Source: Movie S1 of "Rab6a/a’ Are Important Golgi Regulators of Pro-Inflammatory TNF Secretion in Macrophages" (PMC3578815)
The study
The authors ask what the Golgi-associated GTPases Rab6a and Rab6a' do in RAW 264.7 mouse macrophages, in particular in the transport of the inflammatory cytokine TNF from the Golgi to the cell surface after activation with lipopolysaccharide (LPS). They use depletion, inactive mutants, electron microscopy and live imaging.

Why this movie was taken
It is a single-label recording of p230, a golgin protein of the trans-Golgi network (TGN), in living cells. The cells transiently express p230(GRIP)-mCherry, the membrane-targeting GRIP domain of p230 fused to a red fluorescent protein. No LPS or Rab6 manipulation is mentioned for this movie. It is a single panel, shown in inverted greyscale, so dark presumably means more mCherry signal. Widefield deconvolution microscope (DeltaVision), 60x objective, 37 °C. The caption says 5 min at 0.5 s intervals, which would be about 600 frames; this file has 200, so the real time per frame is uncertain. No clock or scale bar is visible.

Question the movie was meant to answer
Where is the p230 label in living macrophages, and how does its distribution behave over time?

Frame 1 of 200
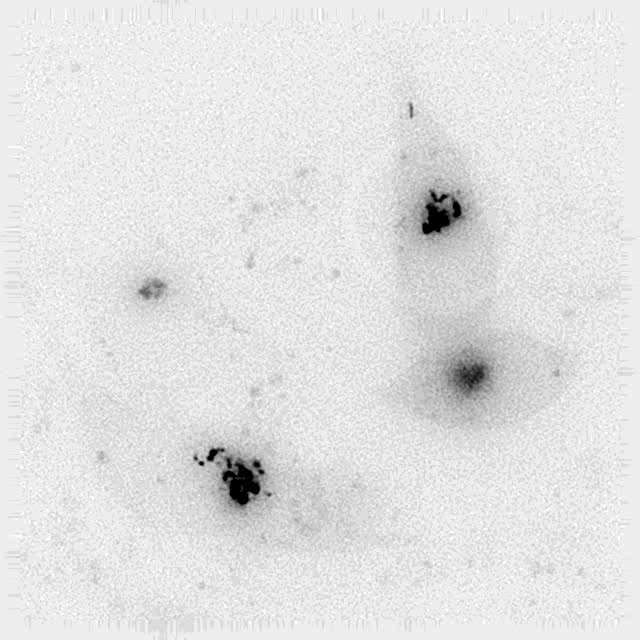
These RAW 264.7 macrophages carry a reporter for the trans-Golgi network (TGN), the exit station where secretory cargo is sorted into tubules and vesicles bound for endosomes or the cell surface. From other work, the small GTPase Arl1, in its GTP-bound form, recruits p230 to TGN membranes through the GRIP domain, and p230-marked carriers take TNF out of the Golgi in LPS-activated macrophages. The GRIP-mCherry fusion lacks most of p230's coiled-coil tether, so it reports where the membrane can recruit p230 rather than the full golgin at work. The movie asks whether that label stays on the Golgi body or also leaves on carriers.

At the start, each of four expressing cells concentrates the reporter in one compact region, as expected for a Golgi gathered near the centrosome by dynein on microtubules. Two cells label strongly, with lobed, irregular clusters; the lower one also has separate puncta beside its main mass, either carriers or TGN elements linked out of focus. A third cell is dim, probably from low expression, and a fourth has a blurred focus, probably out of plane. Faint haze filling some cell bodies fits a cytosolic GRIP pool. One frame cannot show whether any puncta are moving.

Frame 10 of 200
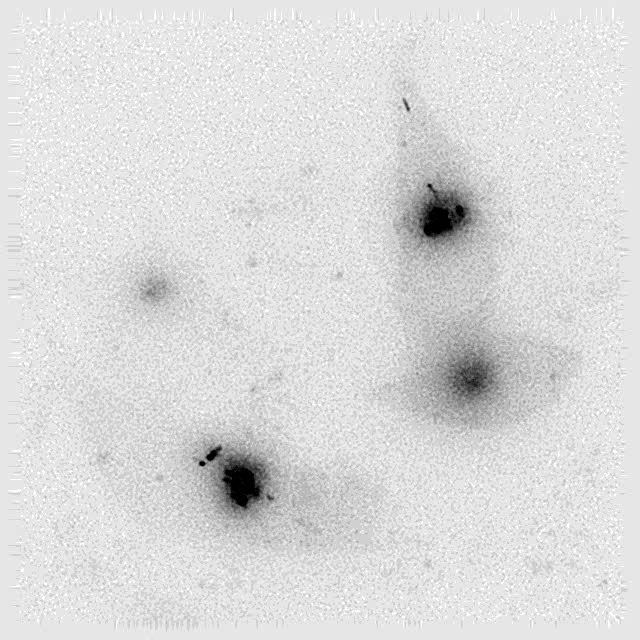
The TGN in each macrophage holds its place and stays compact over these few frames. Most of the apparent change is the focal plane moving through cells whose Golgi bodies sit at different heights. The fourth cell's blurred focus briefly resolves into a dense, lobed TGN and then blurs again while its neighbours do the reverse, which supports the earlier out-of-plane reading. The third cell's TGN stays pale even when sharp, consistent with low expression.

The upper cell offers the best evidence for label beyond the Golgi body. A short rod in its tapered end persists, tilting and shifting slightly toward the tip, so it is probably a tubular carrier, perhaps aligned along a microtubule. By the end, a thin process with a denser tip projects from the main TGN on the same side. It could be a tubule being drawn out by a motor, but refocusing may simply have revealed it; no fission is visible.

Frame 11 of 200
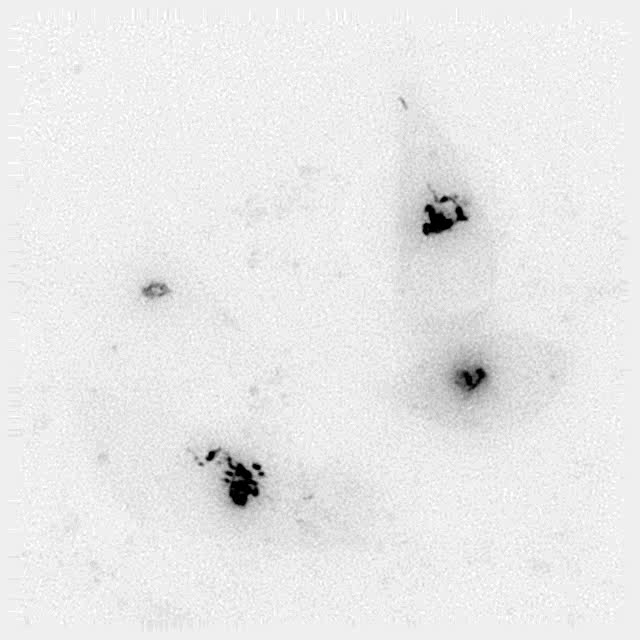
The TGN in each macrophage stays where it was. A shift in focus, rather than remodelling, probably explains the sudden sharpness, because all four cells sharpen together within one frame while their Golgi bodies hold position. It exposes how the GRIP-recruiting membrane is arranged. In the upper cell the TGN forms an open loop of thick lobes joined by a thin strand, the dim cell's TGN is a small ring, and the fourth cell's is a V. In other cells the Golgi ribbon often curls around the centrosome, which may explain these hollows, though the centrosome is unlabelled here.

The lower cell's TGN resolves into many separate-looking puncta around its main mass, and small pieces now partly bridge the gap to the neighbouring cluster. This favours fragmented or linked TGN over a burst of carriers.

The upper cell's thin process persists but loses its dense tip, by defocus or departure, and has not lengthened. The distal rod remains, fainter and barely displaced.

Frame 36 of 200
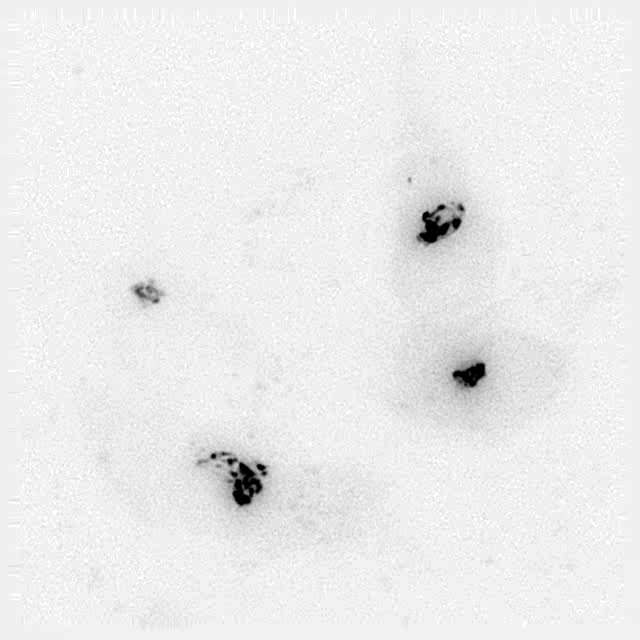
Label beyond the Golgi travels both ways and ends up inward. In the upper macrophage the rod first creeps a little farther into the tapered tip, then turns and runs back toward the TGN. About half of its route is covered in a two-frame dash around frames 18 to 20; it then pauses, fades for a few frames, and is last seen as a small punctum hovering just outside the Golgi body. The reversal and the run-and-pause movement fit a carrier bound to opposing motors on a microtubule, with dynein probably pulling it toward the centrosome. A returning endosomal tubule is therefore as plausible as a secretory one. The rod can be followed through the dash, but the short fade leaves a small doubt that the final punctum is the same carrier. The thin process on this TGN disappears without visible fission.

The Golgi bodies remodel slowly. The upper loop narrows and tilts, and the dim ring broadens and shifts slightly. In the lower cell, the outlying cluster spreads into a beaded row reaching the main mass, strengthening the case for linked TGN elements. The fourth cell's V fills into a dense wedge as its surrounding haze tightens, so focus probably contributes.

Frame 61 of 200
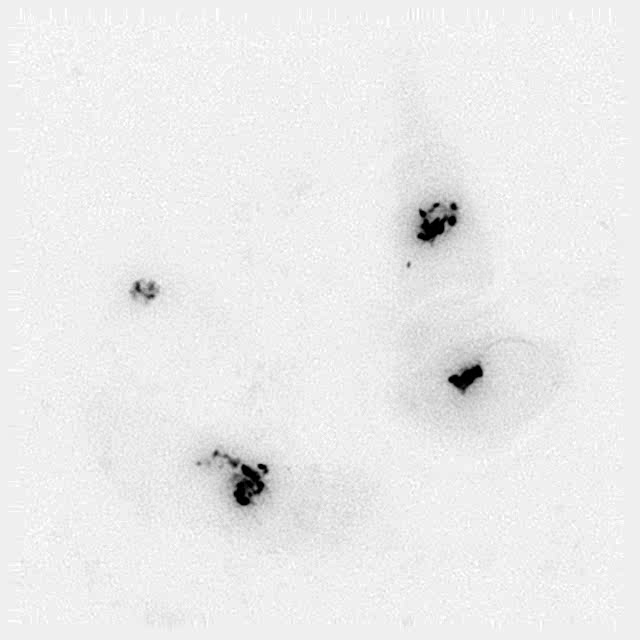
The TGN now sends out tubules in three macrophages, and in one of them a piece visibly breaks away. In the upper cell a tapered tubule grows from the TGN's base; its neck thins, the distal part separates as a free rod and moves outward over two or three frames (frames 49 to 52), then rounds into a punctum and stops. A small stub is left on the TGN. This is fission of a GRIP-positive carrier. In other cells such Golgi fission depends on Rab6 with myosin II and the kinesin KIF20A (PMC5665954); none of these is labelled here. The carrier barely moves afterward, so it is probably paused between motor runs.

In the fourth cell a short spike emerges from one corner of the dense TGN and lengthens steadily over about ten frames into a thin arc that curves along the cell margin, then stops growing. Its smooth curve suggests a kinesin drawing membrane along a bent microtubule. By the end the arc is faint near its base. The lower cell grows a shorter tubule on the side opposite its outlying row, which shrinks back without leaving a visible piece.

The earlier inbound element elongates near the upper TGN while a short TGN projection briefly points toward it, and it is then lost; recapture by fusion is possible. The main Golgi bodies persist, so export draws on little of their membrane.

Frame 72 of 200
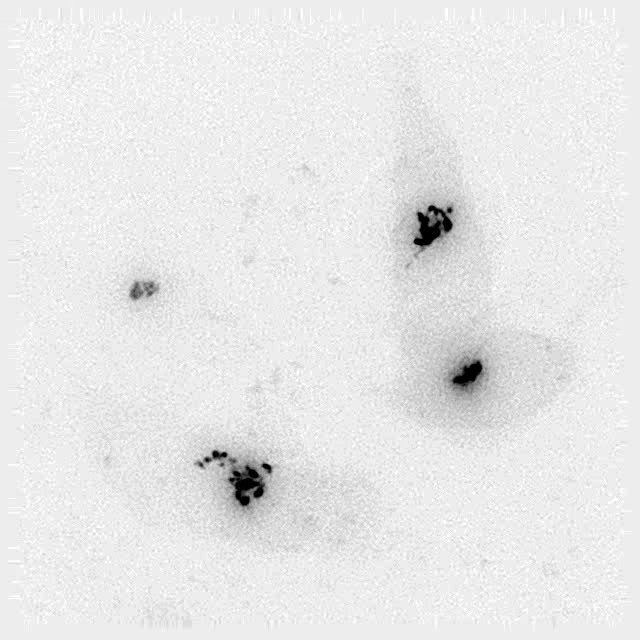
The upper macrophage probably sends a second tubule out of the site that has just released a carrier. The paused carrier stays almost in place, stretches into a short rod, drops out during a brief defocus and returns. Only then does a thin, beaded tubule grow from the TGN's base toward it, at first with a clear gap between them. A tubule following the same microtubule track explains this better than a neck that had never broken.

The fourth cell's arc probably detaches at its base and moves off. Its TGN end goes first, and the remaining segment lies progressively nearer the cell margin as it fades, which is the reverse of a retraction, although a tilting focal plane could contribute. A faint punctum later sits close to the arc's former far end and may be what is left of it, or may be another carrier brought into focus. A second faint speck at the margin was there while the arc was still growing and is unrelated.

In the lower cell, the outlying row now resolves into separate puncta, so its continuity depends partly on focus. All four TGN bodies hold position, with changes in their outlines largely following focus.

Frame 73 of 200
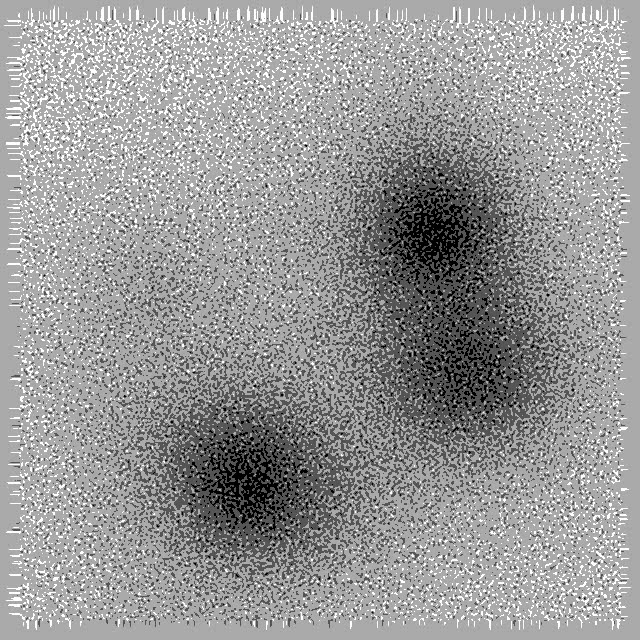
The TGN in these macrophages probably has not changed; the microscope has lost focus for this frame, and the display has been stretched around a weak signal. All four cells lose their sharp Golgi structure in a single frame. The three brighter TGN bodies become broad, rounded blurs still centred on their previous positions, while the dim cell's fades almost into the noise.

Sudden release of the GRIP reporter from membranes, as when Arl1 is inactivated, would also erase the Golgi pattern. However, freed reporter should fill each cell to its edges and reveal its shape, whereas these blurs spread past the cell outlines and lose the upper cell's taper. Simultaneous release in separate, untreated cells is also unlikely.

The upper cell's beaded strand cannot be followed here, so its disappearance is not evidence of fission or retraction. Whether it remains attached must wait until focus returns.

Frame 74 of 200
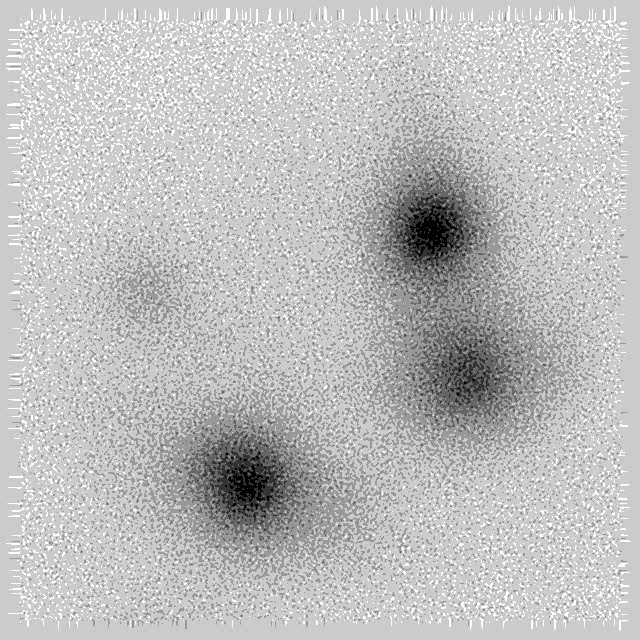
The TGN in each macrophage probably remains intact, with no biological change visible over this single frame. Focus is partly returning: all four blurs tighten together around nearly unchanged centres, and the dim cell's TGN re-emerges from the noise. This strengthens the defocus explanation, since Arl1-dependent re-recruitment of the GRIP reporter would be unlikely to occur in step across four separate cells and should restore sharp lobes rather than smooth, rounded blurs.

The upper and lower cells' Golgi bodies again stand out most strongly, while the fourth cell's is weaker and broader, as before consistent with Golgi bodies at different heights. Fainter haze around the bodies could be cytosolic reporter, unresolved TGN elements or residual blur. Neither the upper cell's beaded strand nor the lower cell's outlying puncta can be resolved yet, so whether the strand is still attached remains open.

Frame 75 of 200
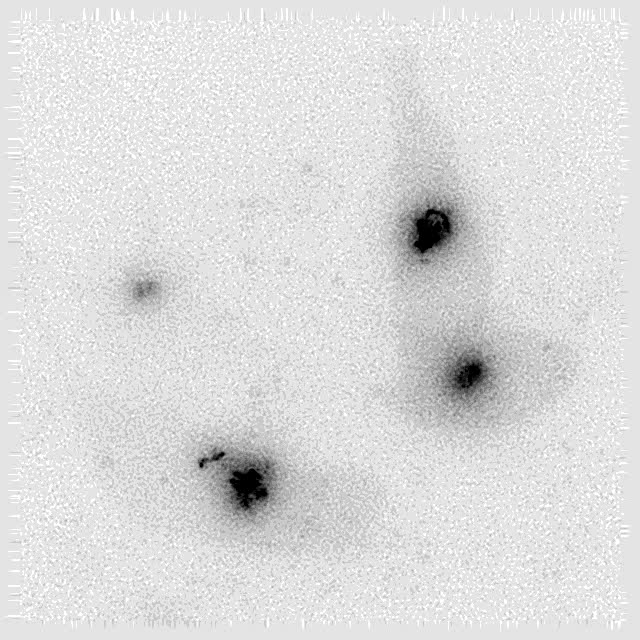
The TGN of each macrophage came through the blurred frames intact: as focus returns, all four Golgi bodies reappear at their earlier positions. The upper cell again shows a dense mass with a thin loop around a paler hollow, and the lower cell its lobed body with a short beaded row beside it. GRIP-reporter release followed by re-recruitment would be unlikely to restore this organisation in a single frame, so defocus now explains the interruption well. The fourth cell's TGN is still soft-edged, probably because it sits at a different height.

The upper cell's beaded strand is not visible. Only a faint speck lies just beyond the TGN's base, perhaps a remnant of the strand or a separate carrier. Fission, retraction and incomplete refocusing all remain possible.

Faint haze now follows the upper cell's taper and fills the fourth cell out toward its margin, supporting a dilute cytosolic GRIP pool alongside the membrane-bound one.

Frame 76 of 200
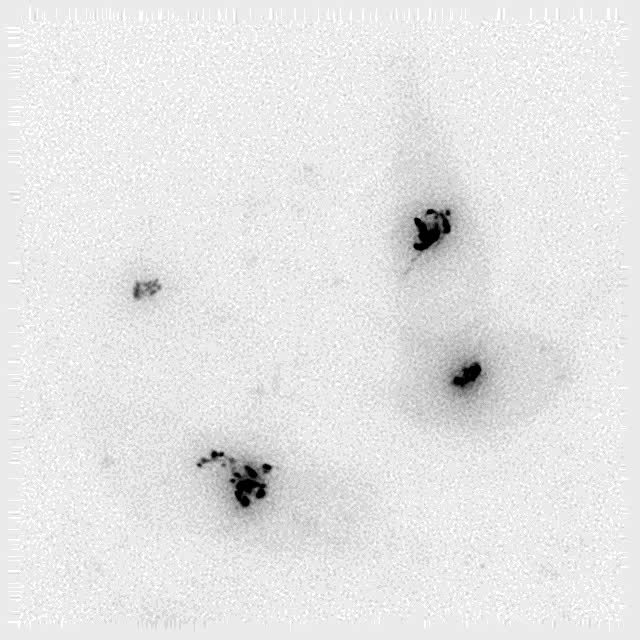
The upper macrophage probably kept its TGN tubule throughout the blurred frames. Once focus is sharp, a thin, faintly beaded strand again runs outward from the TGN's base along much the same line as before, toward the place where the released carrier was paused. The speck in the last frame was probably its blurred inner part, so fission or retraction during the gap now looks less likely, although rapid regrowth along the same track remains possible. The strand appears to reach the TGN, but it is too faint to prove continuity, and no dense punctum marks its far end.

The lower cell's TGN separates into rounded elements, with faint pieces partly bridging to the outlying row. This fits a fragmented or thinly connected TGN; the single-frame change reflects focus. The dim cell's TGN resolves into a small mesh, and the fourth cell's into a compact lobed bar. The fourth cell's arc is still missing despite this sharper view, in keeping with its having detached and moved away.

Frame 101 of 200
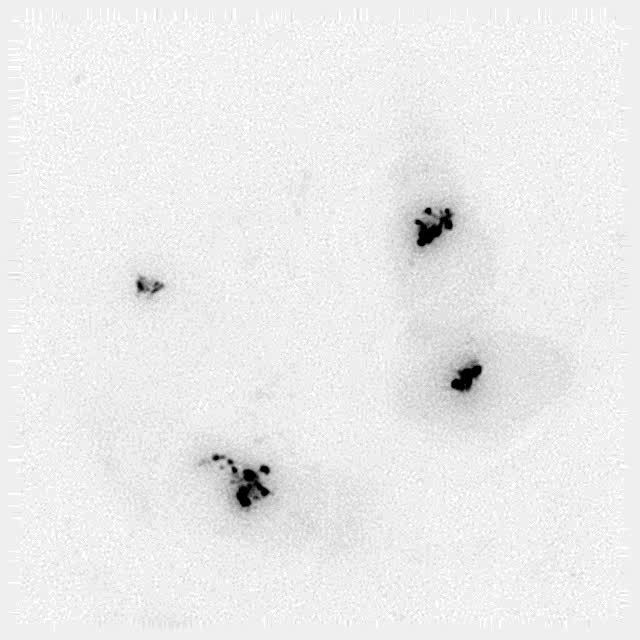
The upper macrophage's TGN keeps sending thin membrane toward the same side of the cell. The strand fades near the TGN, leaving a small punctum alone where the released carrier was paused earlier, so this is probably that carrier with the tubule beside it drawn in or out of view. It fades in turn, and afterward short, faint tubules and specks come and go along the same line. Repeated use of one track from one exit site fits this better than a single strand breaking up.

Midway, a thin straight spike grows from the opposite side of this TGN over about six frames, then shortens to a stub and is gone. It stays attached until it disappears and leaves no free piece, so it probably retracts.

In the lower cell, rounded elements now bridge the outlying row to the main mass while the row's far end fades to a streak. This suggests TGN elements moving inward or reconnecting, perhaps with dynein's help, although focus may contribute. The fourth cell's TGN thickens slightly without a new arc, and the dim cell's mesh becomes a small wedge. All four Golgi bodies stay compact, so exchange with tubules remains minor.

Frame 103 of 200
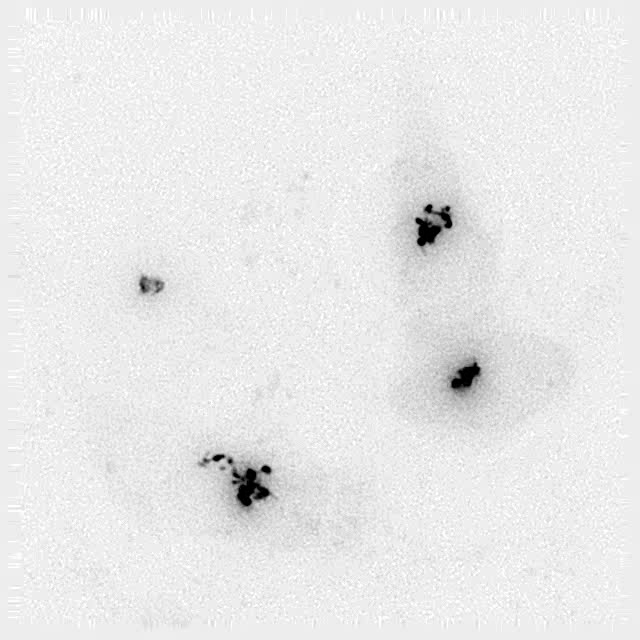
The TGN in all four macrophages holds its position, and most of the change is probably a small focus shift: the first step changes almost nothing, then every Golgi body alters its outline together in the next. The new plane shows more of how the membrane is linked. In the upper cell, a thin strand now joins the small lobes across the hollow, supporting a connected TGN rather than a cluster of separate elements.

In the lower cell, the row's far end sharpens from a streak into puncta, so its earlier fading was at least partly defocus and is weaker evidence for inward movement than I suggested. The link between row and main mass now looks more broken, again leaving its continuity uncertain.

The upper cell's isolated speck is lost, while a short, faint tail appears at the TGN's base. This could be a new or retracting tubule, but a single frame cannot separate either from refocusing.

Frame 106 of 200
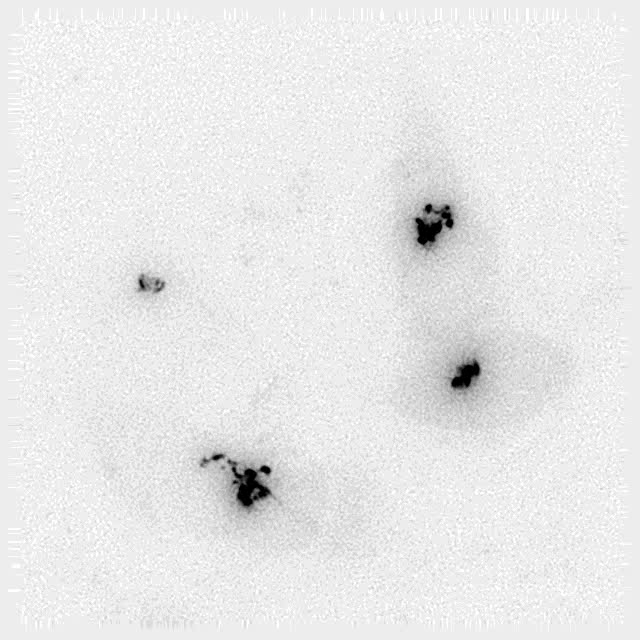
The lower macrophage's TGN is probably sending out a tubule from the side opposite its outlying row. A short spike there is followed by faint, beaded signal farther out, and by the end a thin line runs from the Golgi body into the cell. This fits membrane being drawn along a microtubule by a motor such as kinesin. However, the path differs between frames and focus drifts and returns midway, so a pre-existing tubule coming into view remains possible.

The upper cell's basal tail briefly appears as two short prongs, then one, and is nearly gone when focus recovers. These may be short-lived tubules that failed to extend or detach, though defocus could mimic their loss.

All four Golgi bodies stay in place. Small elements again partly bridge the lower cell's row and main mass, so the broken link in the last note was not clear evidence of separation.

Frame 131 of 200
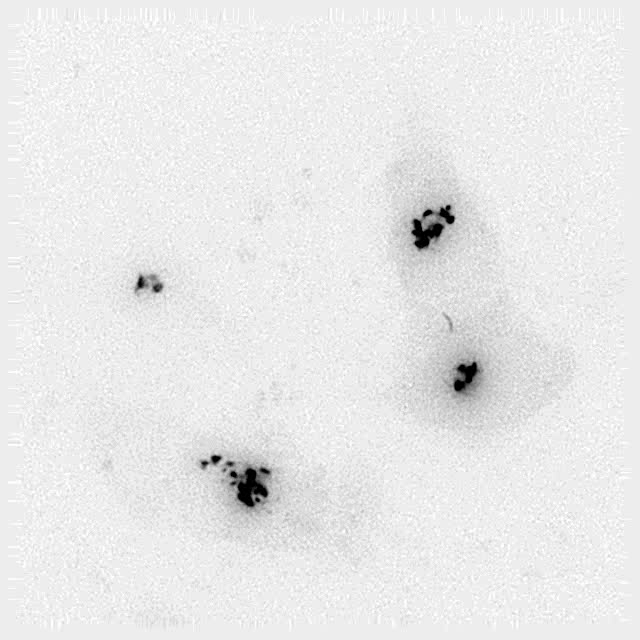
A free GRIP-positive tubule enters the fourth macrophage's view from its border with the upper cell and moves toward its TGN. It first shows as a faint smear at the border, one frame later is a long, sharp rod pointing at the Golgi body, and then bends into a curve a little farther in. A clear gap always separates it from the TGN, so it is an incoming or passing carrier rather than a tubule just released here, and dynein probably pulls it along a curved microtubule. Its sudden appearance means that focus may have revealed it, and its origin is not seen.

In the lower cell the thin tubule lengthens with a dense tip, then its base and shaft fade and it is lost. Puncta next appear along its line; the nearest lingers, drifts back and comes to rest against the TGN edge. Breakage followed by recapture of one piece would give this pattern, but the loss coincides with slight defocus and the pieces cannot be traced to the tubule.

The upper cell's TGN gradually opens into a wider, beaded loop, the dim cell's mesh gathers into two clumps, and the fourth cell's bar becomes more upright. This spread over several frames suggests slow ribbon remodelling, with some contribution from focus.

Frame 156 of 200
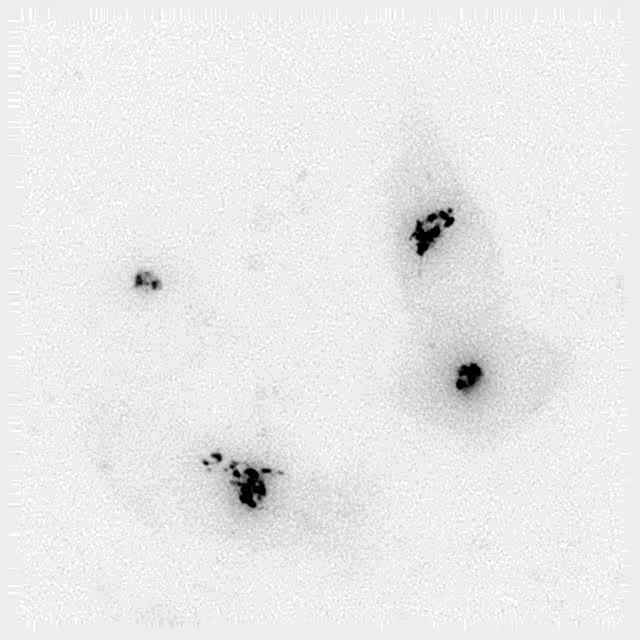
The free tubule in the fourth macrophage travels inward, toward the TGN. Followed frame by frame, it swings crosswise, then shortens and curls into a compact body as it comes closer, so that from the border onward it roughly halves its distance to the centre of the Golgi body. This fits a dynein-driven carrier, perhaps returning from endosomes. It dims while still just short of the TGN edge, so fusion is not seen; about ten frames later a punctum shows for a few frames near the same place, possibly the same carrier back in focus.

The other two strongly labelled cells extend membrane outward. In the lower cell a thin tubule reappears opposite the outlying row, lengthens and holds for several frames. A gap then opens near its base and a short rod is left just outside the TGN, later breaking into beads that stay along its line. This fits fission better than retraction, although a neck too thin to see cannot be excluded. In the upper cell, a basal tubule reappears and persists, while a second along the TGN's flank grows and then shrinks to a stub, so neighbouring tubules behave independently. That cell's loop narrows and the fourth cell's TGN rounds up, but no Golgi body disperses.

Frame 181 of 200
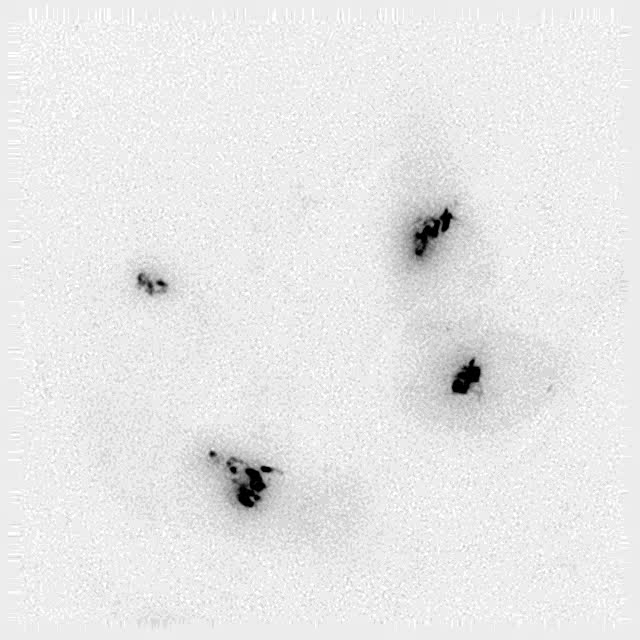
The macrophages keep cycling small amounts of TGN membrane through tubules and carriers. In the lower cell, the tubule opposite the outlying row extends quickly into a long thin line, then shortens step by step to a stub, stays short, and later shows a fine tip again. Its far end draws in progressively, so this one retracts. Near the end a short free rod appears faintly well out in this cell, while the tubule is only a stub, so it was not seen to come from it.

The upper cell's basal tubule gains a dense tip that for a moment seems separate, then shows its neck again. The tubule next bends back until its strands close into a small loop against the TGN's flank, and the loop shortens to a prong. A tubule curling back to touch its own TGN, or two tubules meeting, would look like this; either way the membrane is not released.

In the fourth cell, a GRIP-positive punctum appears at the far margin and stays nearly still for about ten frames, probably paused or tethered, then stretches, steps along the margin and is lost. Its origin and any fusion with the surface were not seen. A fainter rod farther along the margin is probably not this carrier, since a speck sat there before it appeared.

A final focus shift probably explains the linked outlying row and the fourth TGN's new spike and fine strands, since all four outlines change together.

